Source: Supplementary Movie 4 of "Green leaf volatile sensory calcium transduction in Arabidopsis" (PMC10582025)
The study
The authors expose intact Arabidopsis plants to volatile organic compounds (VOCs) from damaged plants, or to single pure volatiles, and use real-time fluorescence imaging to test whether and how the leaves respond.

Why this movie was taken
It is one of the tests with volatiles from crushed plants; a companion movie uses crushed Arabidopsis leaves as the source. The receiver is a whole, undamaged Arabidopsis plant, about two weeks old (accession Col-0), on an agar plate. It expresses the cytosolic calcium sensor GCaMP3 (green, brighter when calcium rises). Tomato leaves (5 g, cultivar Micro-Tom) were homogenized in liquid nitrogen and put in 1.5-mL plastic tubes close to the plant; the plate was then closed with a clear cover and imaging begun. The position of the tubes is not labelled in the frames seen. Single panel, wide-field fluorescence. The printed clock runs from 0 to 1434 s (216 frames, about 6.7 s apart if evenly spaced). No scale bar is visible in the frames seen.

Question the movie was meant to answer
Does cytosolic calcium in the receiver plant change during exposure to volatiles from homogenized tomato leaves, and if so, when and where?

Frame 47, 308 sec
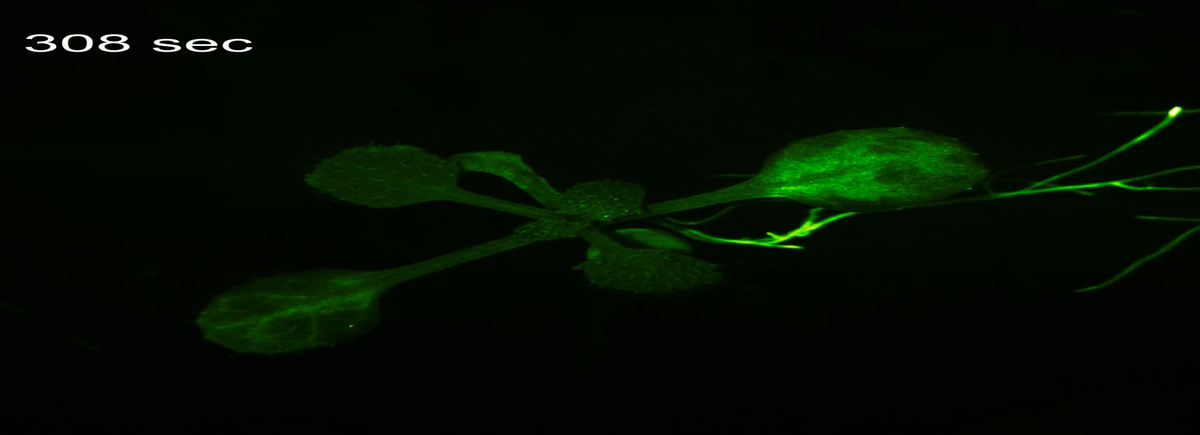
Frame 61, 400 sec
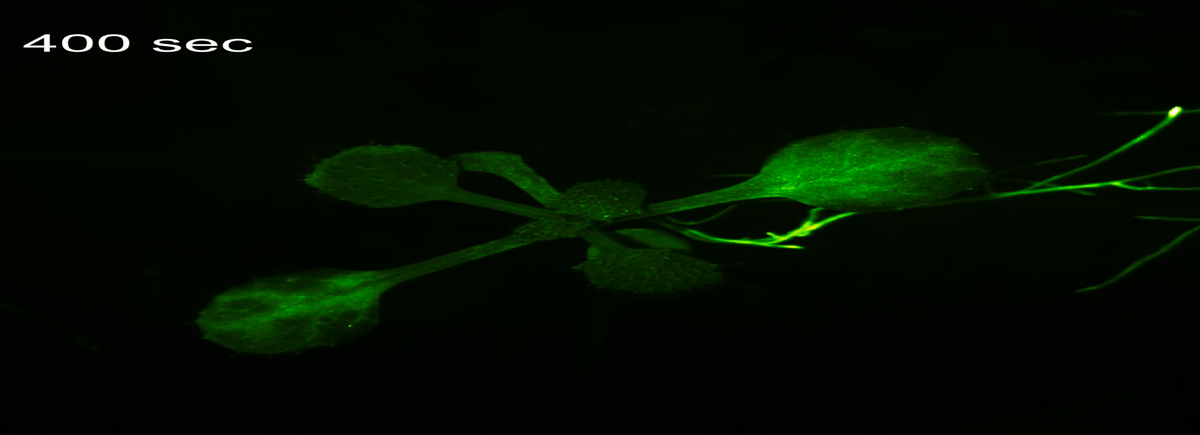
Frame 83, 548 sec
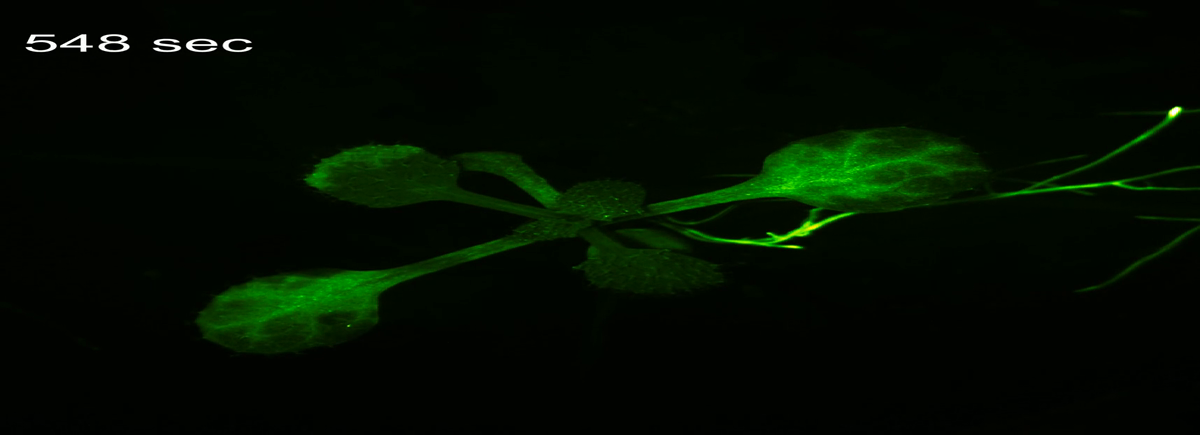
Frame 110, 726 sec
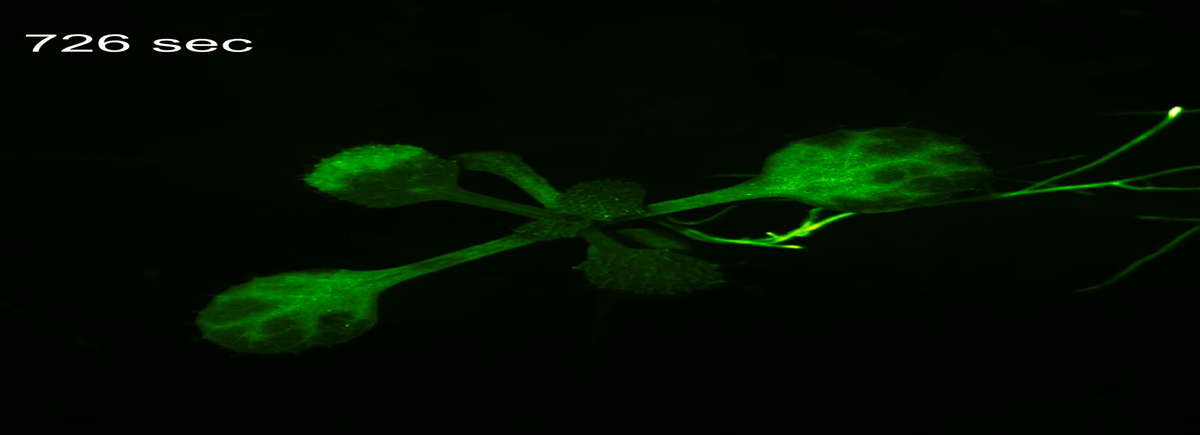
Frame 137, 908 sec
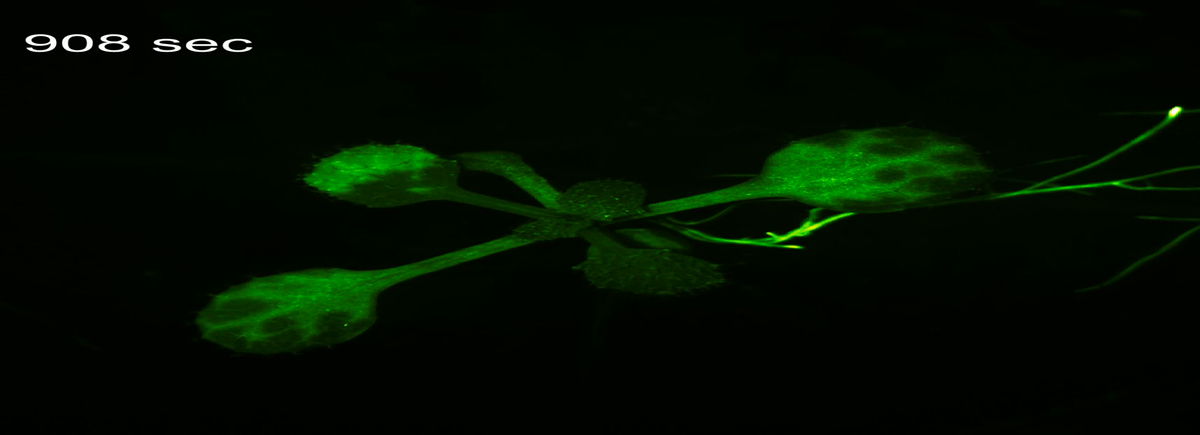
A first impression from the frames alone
The tissue island that fills with calcium last is among the first to empty, and then stays low. A sharply bounded island is dark at about 286-325 s while its neighbours are bright. It fills by about 400 s, is dark again in nearly the same place by about 486 s, and keeps that border to 1434 s. Its calcium pulse is therefore late and short (about two minutes), while tissue a few veins away stays high for more than ten minutes. The notes treat the late filling and the later low islands as separate events; the matching position suggests one compartment with its own kinetics. By inference, these mesophyll patches, probably areoles enclosed by veins, have a higher threshold and stronger calcium removal, become refractory, or receive less vapour. Limited vapour access alone would explain the late start but less easily the early fall beside persistently bright neighbours.

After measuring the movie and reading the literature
Late leaf patch gives a brief calcium pulse
In one leaf exposed to vapours from crushed tomato leaves, a small patch between thin bright lines filled with calcium late, emptied a few minutes later and then stayed dim, while some nearby tissue stayed bright for more than ten minutes.

Two tests went against wider readings, and they come first. The claim that the last tissue to fill is among the first islands to empty failed: of eight transient patches in this blade six empty before the focal island and one after, and onset and fall rank together (rho 0.80 and 0.92, n=8). My own wider idea, that calcium persists according to distance from the vein, also failed: off the veins none of three blades differed from shifted vein maps.

What is seen is smaller and sound. One island in the distal half of the right blade is dark at about 290 s (0.47 dF/F), peaks at 453 s (2.02) and is low again by 908 s (0.50), while a basal point stays at 2.5 or more. Drift, saturation and baseline do not explain it. The late dark core lies 96-99% inside the region dark at 240-307 s, though it is about half its size or less. So the reader's idea that the two dark phases share one place holds for this island. It does not extend cleanly: the whole-blade match beats its control in 1 of 3 blades. The pulse lasts 267 s at half height rather than two minutes. Its rim rises and falls before its centre, in one island only, and blur from bright neighbours may add to this.

Late onset goes with poor retention in 4 of 7 position bins of this blade, the distal ones, and not in Movie 9. Across movies, lasting dark interveinal patches after filling appear in 1 of 3 suitable movies: Movie 9, a mesophyll sensor with pure Z-3-hexenal. Movie 3, the closest match, shows late-filling islands but ends evenly lit. In Movie 9, 15 patches again show later filling with later emptying (rho 0.81), partly because both run from tip to base.

The likeliest explanation is mixed tissue kinetics: transient signal in some interveinal tissue and sustained signal elsewhere, including vascular cells, which stay bright in Movie 10. Which cells make this island, and why it starts late, is untested. Stomatal access, vapour supply and mild damage remain open, and refractoriness needs a second pulse.

The source paper prints the islands in Fig. 2b and cell-type traces in Fig. 6 without describing islands in the parts I read; Supplementary Fig. 1 is the hpl1 control. What remains new is a modest timing detail: patches that fill later empty later.

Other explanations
1. High threshold plus fast removal in one compartment, the first reader's view (about 15%). For: late onset goes with low retention in 4 of 7 bins of this blade. Against: 3 of 7 bins, Movie 9 (within-bin rho -0.20 to +0.28), and the island's pulse (254 s) is the longest of the distal patches.
2. Vapour access or changing supply: stomatal patchiness, closure during exposure, aldehyde metabolism (about 20%). For: ABA closure delays the response in the paper; rim-first filling would fit inward entry. Against: does not alone explain a fall beside tissue that stays high. No stomatal measurement exists for this leaf.
3. Mild toxicity or sensor loss (about 8%). Against: the island ends at +0.32 dF/F; the 1st percentile in Movie 9 ends at +0.16. Damage without sensor loss is not excluded.
4. Tilt, shading, blur or display (about 7%). Against: small drift, smooth baseline, near-zero saturation. Wide-field scatter from bright neighbours could still inflate the rim's apparent plateau and its early timing.
Refractoriness: cannot be tested; there is one exposure.

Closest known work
Nearest opened: PMC10582025 (source). Same movie; prints the islands (Fig. 2b) and cell-type kinetics (Fig. 6e). Left as new: the timing of one island and the first-filled, first-emptied order of eight patches, not described in the parts read.
PMC13323021 (opened, passages): herbivore volatiles raise receiver calcium mainly in the midvein, dependent on GLR3.3/3.6; same vein-lamina contrast, no island timing in the passages read.
PMC9586480 (opened, passages): local wound calcium waves by amino-acid diffusion; a possible route for inward filling; different stimulus, no islands in the passages read.
Not opened, abstracts only: PMC3340338 (C6 aldehydes diffuse into intact tissue of wounded leaves), PMC3779832 and PMC7332885 (patchy stomatal or gas-exchange behaviour).

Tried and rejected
Vein-distance rule: my first draft favoured it from the look of Movie 9's map. A ridge-based vein map with distance bins, amplitude matching and shifted-map controls gave null results off the veins in 3 of 3 blades, so it is withdrawn. In Movie 9 the late signal does fall with distance (2.95 to 1.72), but shifted vein maps give rho as low as -0.17, so a blade-wide gradient can produce it. The vein maps are automatic and incomplete, so the test is not decisive.
First crop cut the blade; redone in a check. The lower-left mask was partial; point traces there are mixed: one patch spikes to 2.00 at 327 s and is 0.18 by 447 s, another patch peaks only near 693 s. In the lower-left blade kept signal rises slightly with distance. Movie 9's onset-fall rank is partly tip-to-base: local rho 0.05. Movie 5's local value is also 0.05; Movie 3's is -0.03, from a coarse mask. Patches were chosen for being transient, so short duration is not independent evidence.

